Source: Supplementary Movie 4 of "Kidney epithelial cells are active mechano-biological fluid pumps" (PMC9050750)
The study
The authors grow kidney epithelial cells on a porous membrane between an apical and a basal channel of a microfluidic device, in which they can measure fluid flow across the cell layer and set the hydraulic pressure on each side.

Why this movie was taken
To follow the actin cytoskeleton in live cells while the pressure difference across the layer is changed. The cells are MDCK-II (dog kidney line), transiently transfected with F-tractin-EGFP, which labels F-actin (shown in grey; brighter means more label). Each image is a single confocal slice in the baso-lateral part of the cells. Three panels side by side show the same field under three consecutive conditions: left, no pressure gradient (ΔP = 0 Pa); middle, gradient applied (ΔP = 200 Pa, basal minus apical); right, gradient removed (ΔP = 0 Pa). All three panels play together, each with its own printed clock from 0 to 600 s. The methods give a 1 min interval, but the movie may be sampled faster. Scale bar 10 µm.

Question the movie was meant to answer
Does baso-lateral F-actin differ between the three pressure conditions, and if so how, where and when?

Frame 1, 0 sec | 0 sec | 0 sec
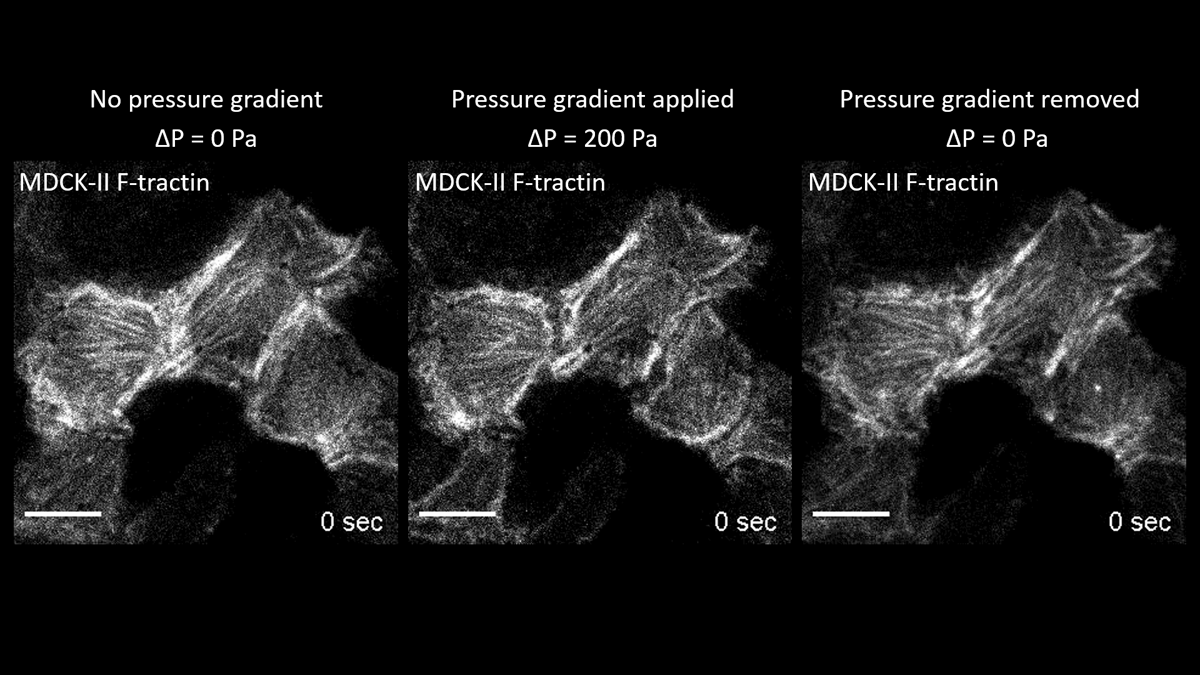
These kidney epithelial cells form a sheet that transports solutes and water between its apical and basal sides, normally mainly apical to basal in MDCK layers. Na⁺/K⁺-ATPase in the baso-lateral membrane drives that transport, and tight junctions seal the gaps between cells. Beneath the membrane, an actin cortex coupled to cadherin junctions supports the lateral walls, while basal stress fibres, bundled with myosin II, pull on adhesions to the porous support. A higher basal pressure opposes the usual transport direction and pushes the layer up from its support, so the experiment asks whether this actin responds, and whether any response reverses.

Only transfected cells report F-actin, so the dark areas between them are probably unlabelled neighbours rather than holes. Without a gradient, the cells carry a strong cortex and well-ordered stress fibres, fanned in one cell and parallel in its elongated neighbour. Under 200 Pa, actin already looks different at clock zero: fibres in the elongated cell are fainter, peripheral bands stand out, and dark clefts separate the cortices of adjoining cells. After removal, fibres are clear again and those borders look closer. This suggests a reversible response, although lifting of cells through the single optical slice could contribute, and the delay between each pressure change and its clock zero is not given.

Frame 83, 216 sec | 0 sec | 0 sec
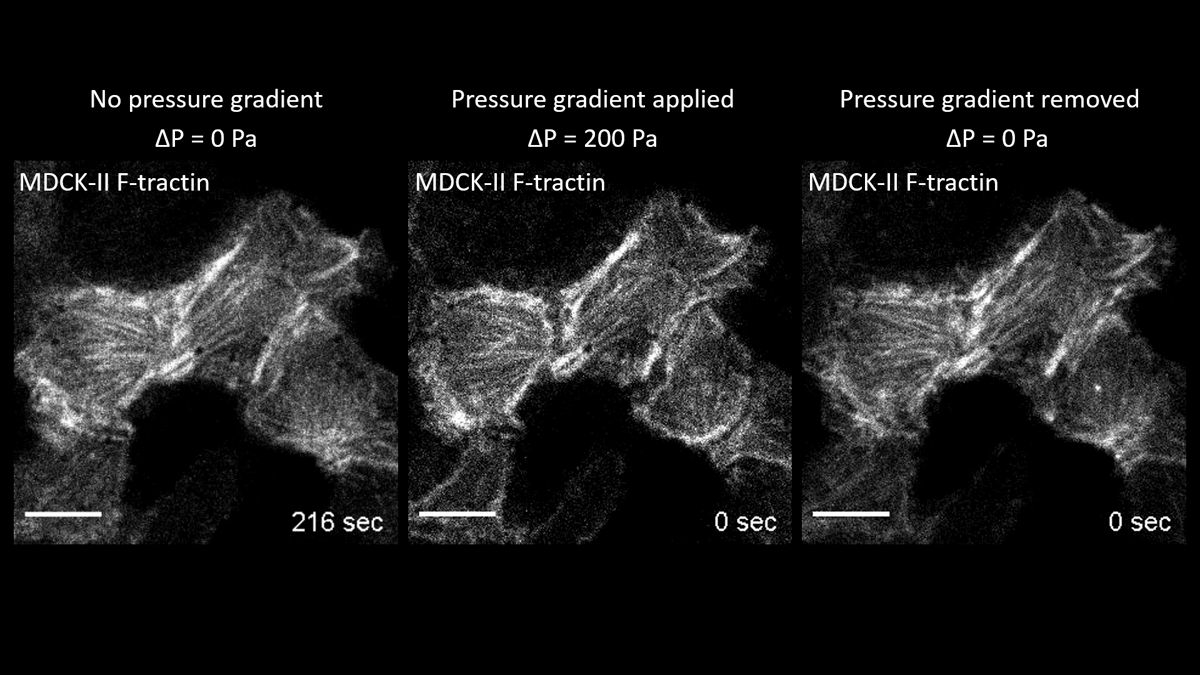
Without a pressure gradient, the cells hold their baso-lateral actin network in a steady state while remodelling its edges. The stress fibres stay fanned in one cell and parallel in its elongated neighbour over 216 s, so their anchorage and tension are probably sustained, even though actin in stress fibres of other cells exchanges with a time constant of about 5 min [PMC9639824].

The margins change more. The fan cell's outer cortical band becomes fainter and more diffuse, its far-edge actin patch keeps changing shape, and the broad band between the elongated cell and its right-hand neighbour thins into finer strands. At the lower tip of that contact a bright curl of F-actin appears at 176 s, is largest at 184 s and is gone by about 200 s. So bursts of local actin assembly, perhaps on a membrane fold or at a strained junction, occur without any pressure and within seconds.

The drift runs away from the sharp peripheral bands seen under 200 Pa, so it would not readily explain them. Only the no-gradient clock has advanced; the other two conditions are held at their first image and say nothing yet about kinetics.

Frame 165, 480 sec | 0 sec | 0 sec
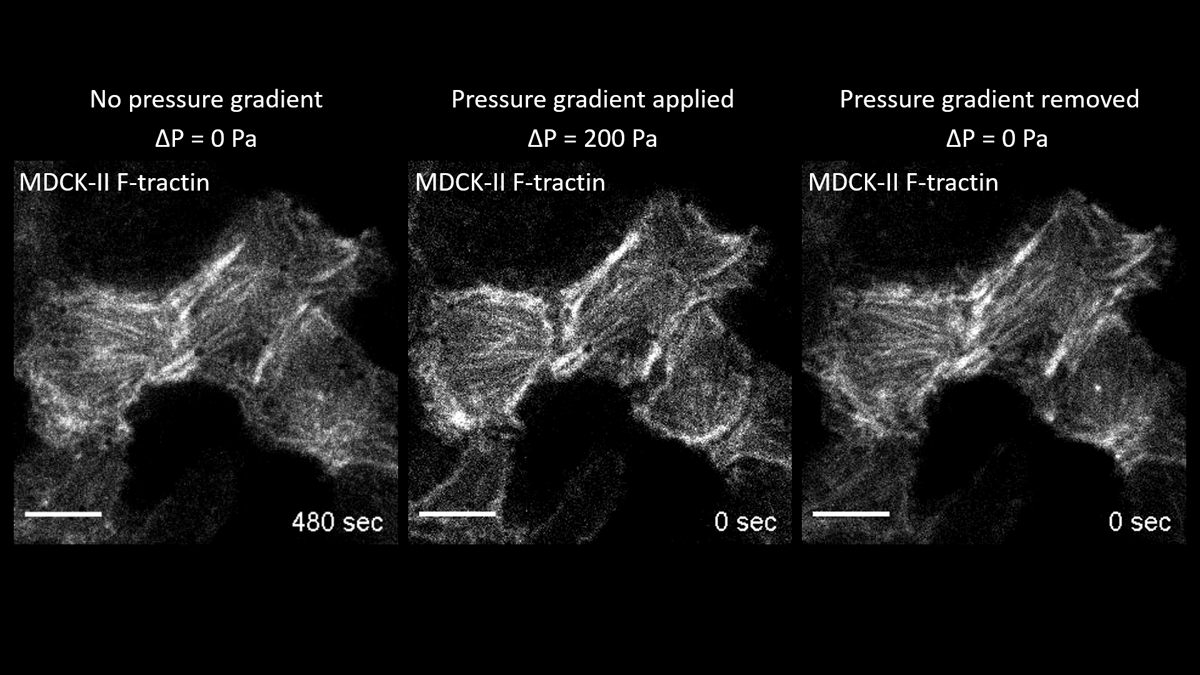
Without a pressure gradient, the epithelial cells still keep the same baso-lateral actin architecture after 480 s. The fan cell's stress fibres and the elongated cell's parallel fibres hold their orientation, and the paired bundle at the edge of the unlabelled gap stays in place. Bundles that outlast typical filament turnover suggest that assembly balances loss, while myosin tension and adhesion anchorage probably preserve their alignment.

Remodelling stays local, but not always slow. The right-hand neighbour shows faint internal puncta near 360 s, then builds one bright spot from about 440 s that becomes a small crescent, roughly 1.5 µm across, at 464 s and is nearly gone by 480 s. It may be actin on an endocytic or invaginated membrane. An internal actin structure can therefore form and disappear within a minute with no applied pressure.

The actin-rich patch at the fan cell's far edge ends dimmer and its fibres lose some contrast, which mild bleaching could do. No dark clefts open between the labelled neighbours and no sharp peripheral rims form, so spontaneous drift over eight minutes does not reproduce that part of the 200 Pa pattern. The two other conditions remain at clock zero and add no kinetic information.

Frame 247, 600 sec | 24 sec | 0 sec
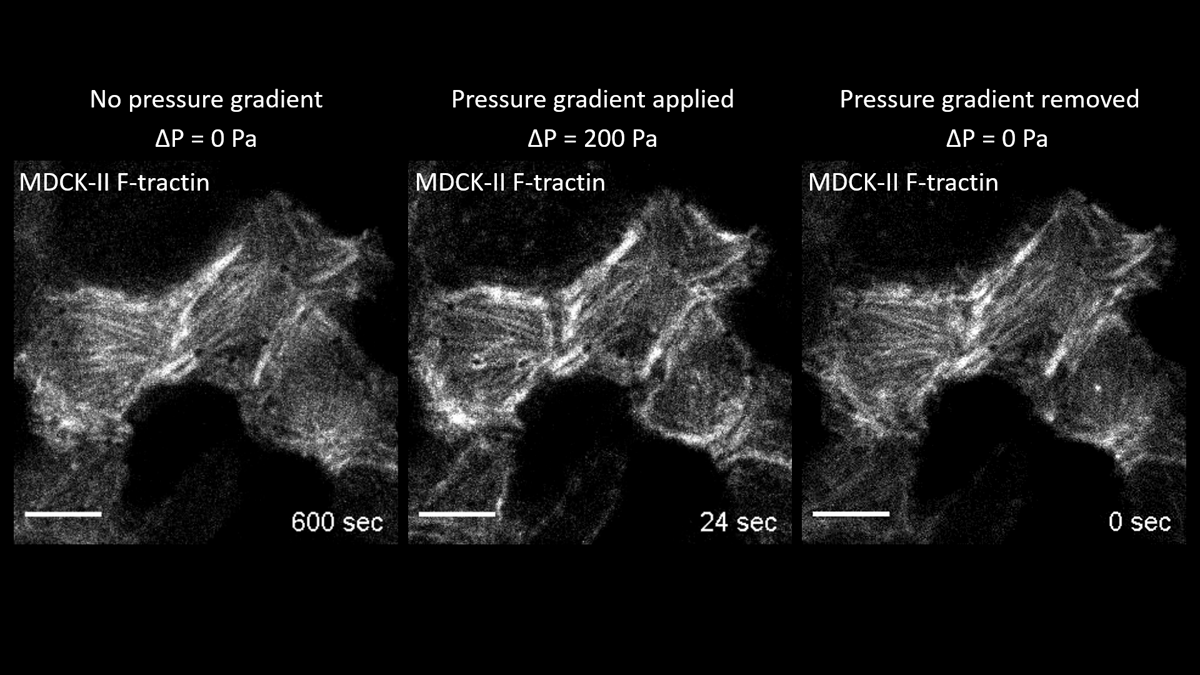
The cells complete the no-gradient control with their actin architecture intact: at 600 s the fanned and parallel stress fibres are still in place and no clefts have opened, so ten minutes of spontaneous turnover does not produce the 200 Pa pattern.

Under pressure, the first 24 s show the cells holding that pattern and refining it. The fan cell's border facing the elongated cell becomes a straighter, more continuous band, and the dark cleft beside it persists. The elongated cell's short bar near its right-hand neighbour lengthens into a band along the contact. Actin is probably being gathered or tensioned at lateral cortices as basal pressure loads them, though a small shift in cell height through the slice could look similar. Small actin-lined rings also appear inside the fan cell, possibly coated vesicles or vacuoles.

Stress fibres remain visible in both cells, so the earlier fading was partial, and may have been exaggerated by the grainier first image. The gradient-removed condition has not started.

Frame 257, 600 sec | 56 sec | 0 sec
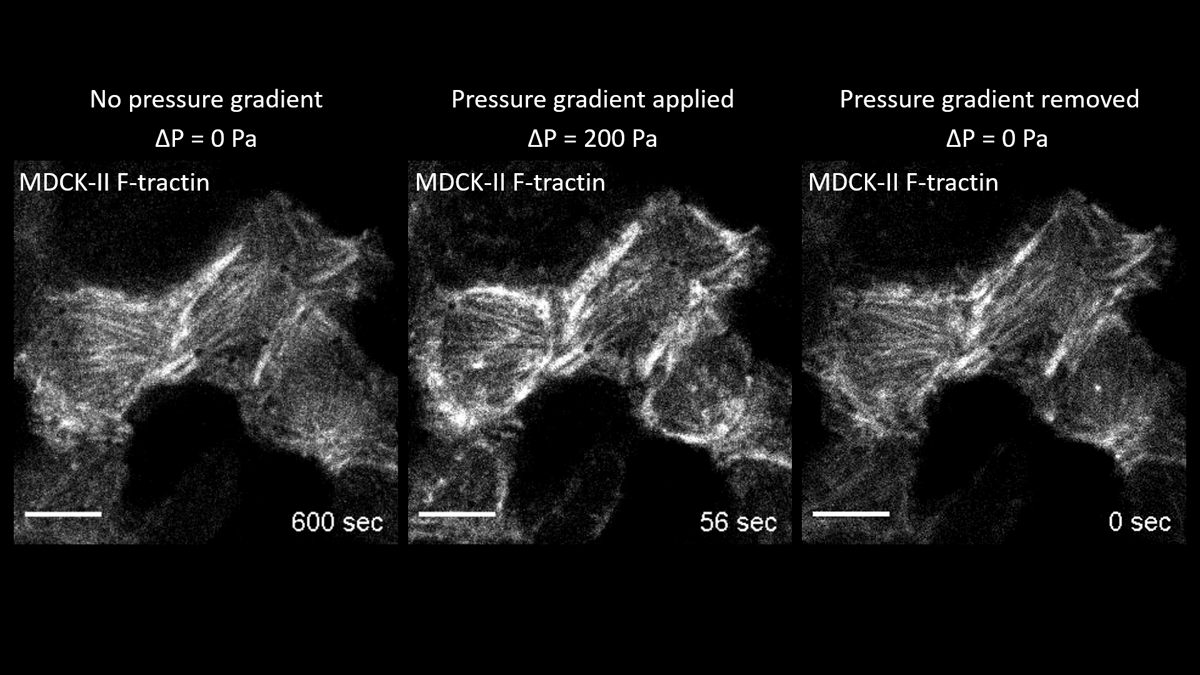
Under 200 Pa, the cells gain F-actin label in the baso-lateral slice and reinforce their margins within the first minute. The labelled area brightens by roughly 10% by 56 s, and the interiors brighten along with the rims, so this is not a simple transfer of actin from fibres to cortex. The elongated cell's central fibres become shorter and patchier, while the band along its outer edge fills in and the one at its right-hand contact broadens. The fan cell gains a thicker, rounder rim around the fibres it retains, and the dim cell below it now shows a curved border more clearly than straight fibres.

Pressure on the basal face probably loads the cortex, which then recruits actin, while some fibres lose tension or order. In cultured amphibian kidney cells, basal pressure likewise changes lateral actin, and it also makes cells taller [PMC6678979], so altered cell height could contribute here. Small dark marks that stay fixed from condition to condition, probably pores in the support, remain as distinct as before, which argues against the layer simply lifting out of the slice.

Actin puncta also gather inside the right-hand neighbour, possibly vesicles or membrane folds. The fan cell's straight border facing the elongated cell has weakened again, so its reinforcement was brief.

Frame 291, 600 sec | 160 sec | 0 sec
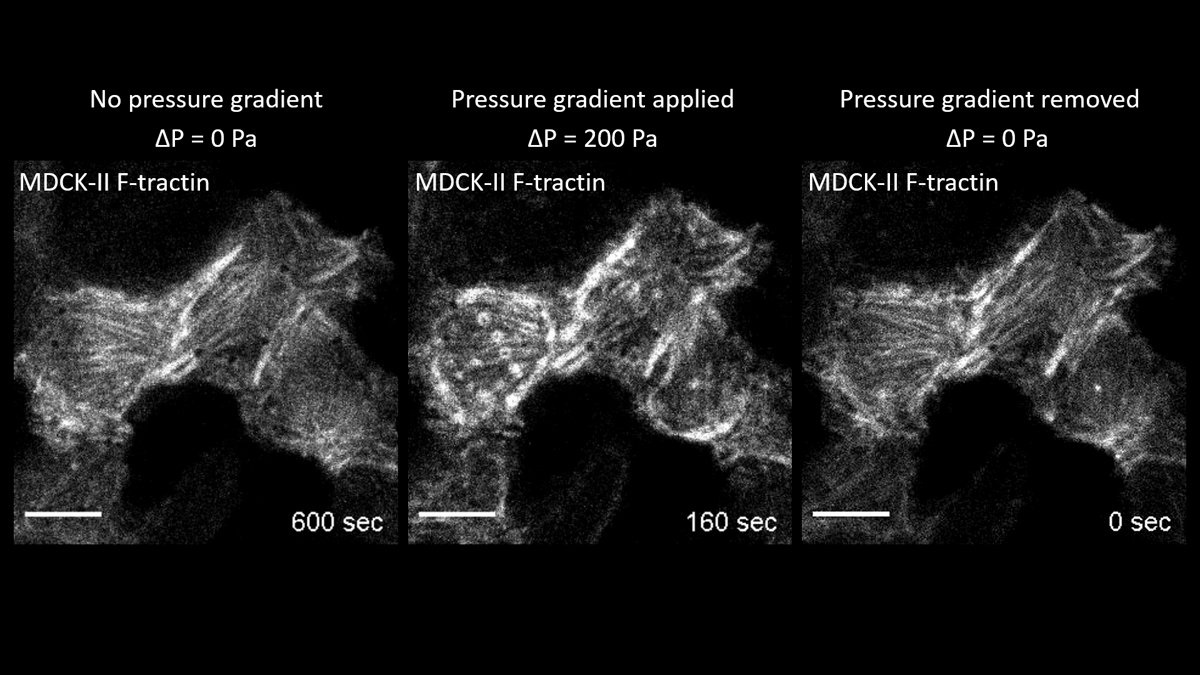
Under sustained 200 Pa, the cells now build small actin-lined rings and bright puncta in their interiors, a second phase after the early rim strengthening. The fan cell gains most: a few spots become many rings, roughly 1 µm across, mainly after 100 s, as its fibres shorten to remnants beside the elongated cell. The elongated cell starts at about the same time, with clear rings from about 80 s among its fragmenting fibres. The right-hand neighbour's puncta, present earlier, peak near 80–110 s and then thin out, leaving one main spot.

The rings may be actin coats on membrane pushed inward by basal pressure, such as inverse blebs, or on vesicles or vacuoles; actin nodes left by dismantled fibres could account for solid puncta. Doming through the slice could remove fibres from view, but would not readily create scattered rings.

Peripheral actin is not simply accumulating: the fan cell's lower rim breaks into clumps and the dim cell's curved border fades. However, the fan cell's border facing the elongated cell has re-formed as a curved band, so its weakening was temporary.

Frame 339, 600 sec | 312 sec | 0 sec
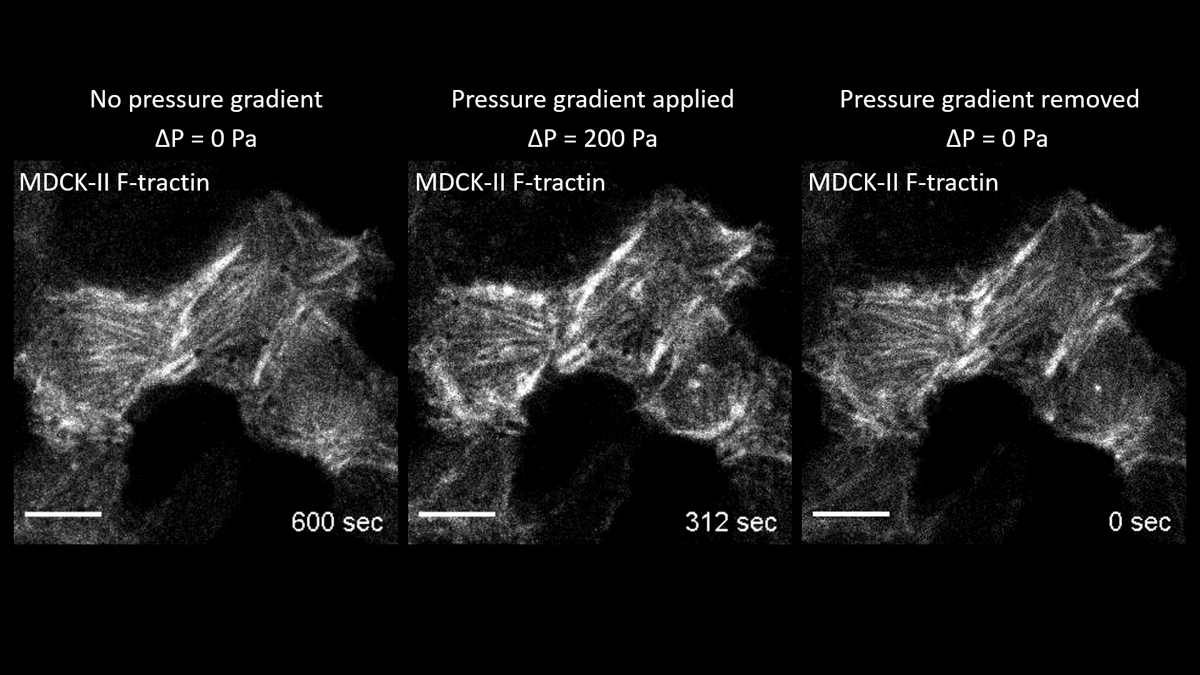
Still under 200 Pa, the fan cell clears most of its actin rings and recovers a visible fan of stress fibres, so this wave of internal structures is transient. Many rings persist to about 208 s, a few become bright, filled spots near 240 s, and by 312 s few remain. Individual structures keep their place for one to two minutes while changing from ring to spot. Ring, compact spot, then loss would fit inward membrane blebs that recruit actomyosin and are squeezed back, as described for inverse blebs in endothelium [PMC7603353], but actin-coated vesicles could behave similarly.

The fibres return along their old directions, so they may have been masked by the rings or loosened rather than dismantled, although regrowth from retained adhesions is possible.

The cells are not synchronized. The right-hand neighbour shows clearer rings around 264–288 s, while the elongated cell's interior stays patchy as its outer-edge band becomes narrower and straighter. The cleft beside the fan cell persists, so recovery under load is partial.

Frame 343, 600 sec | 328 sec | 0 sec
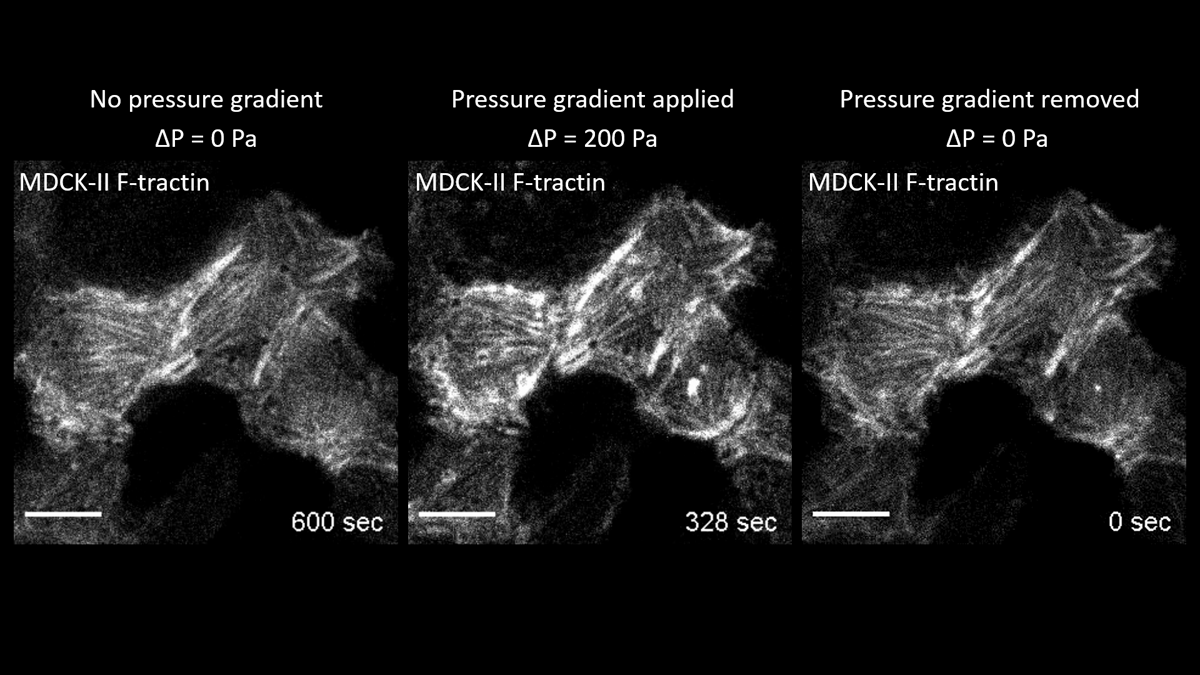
Under sustained 200 Pa, the right-hand neighbour assembles F-actin on one compact internal spot, which brightens by 320 s and becomes an elongated body about 2.5 µm long by 328 s. The body grows from a punctum that has occupied this site since the first half-minute of the 200 Pa record, not from the clearer rings of 264–288 s: the ring lay 1–2 µm away and shrinks to its own small spot at the same time. Growth within 16 s suggests rapid local actin assembly, probably on a membrane invagination or vesicle anchored there, although a structure moving into the slice could look the same.

The elongated cell also begins to recover straight fibres, which now radiate more distinctly from the paired bundle into its patchy interior along roughly their earlier direction. The fan cell keeps its recovered fibres, but a small ring persists among them and another sits at the lower end of its border, so ring formation has declined rather than stopped. Fibre recovery and actin-coated structures therefore coexist under load. The cleft between these two cells remains but is narrowing or filling, so contact under pressure is not fixed.

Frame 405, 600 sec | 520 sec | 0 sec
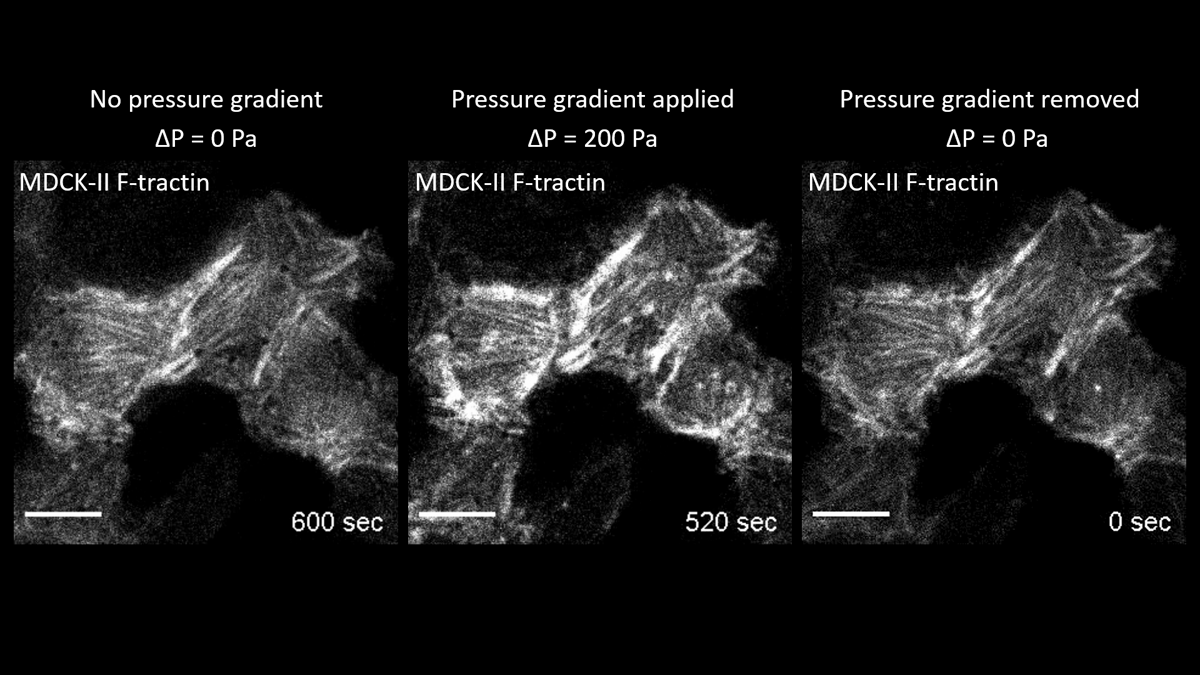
Under sustained 200 Pa, the cells repeatedly form and lose internal actin structures while they thicken the bands beside their lateral clefts. The right-hand neighbour's compact body reaches about 3 µm in length near 336–344 s, dims from 360 s and is faint by 392–408 s, but a punctum remains at its site as fainter puncta and small rings come and go around it. The elongated cell forms its own bright spot near 392 s, loses it by about 456 s, then shows new puncta by 504–520 s. The fan cell's rings return between about 360 and 456 s, so the response recurs, asynchronously between cells. Repeated inward blebbing and actin-driven retraction could explain this, but vesicle traffic remains possible.

The cleft between the elongated cell and its right-hand neighbour has been present since the start of this condition. What changes from about 400 s is its border: the actin bands on each side become brighter and more continuous. The fan cell's cleft partly fills near 336–360 s, then is clearest at about 410–480 s. Basal pressure is probably holding the lateral spaces open below the tight junctions, which lie outside this slice, while neighbouring cortices respond. Fibres persist beside the clefts, so separation does not require wholesale fibre loss.

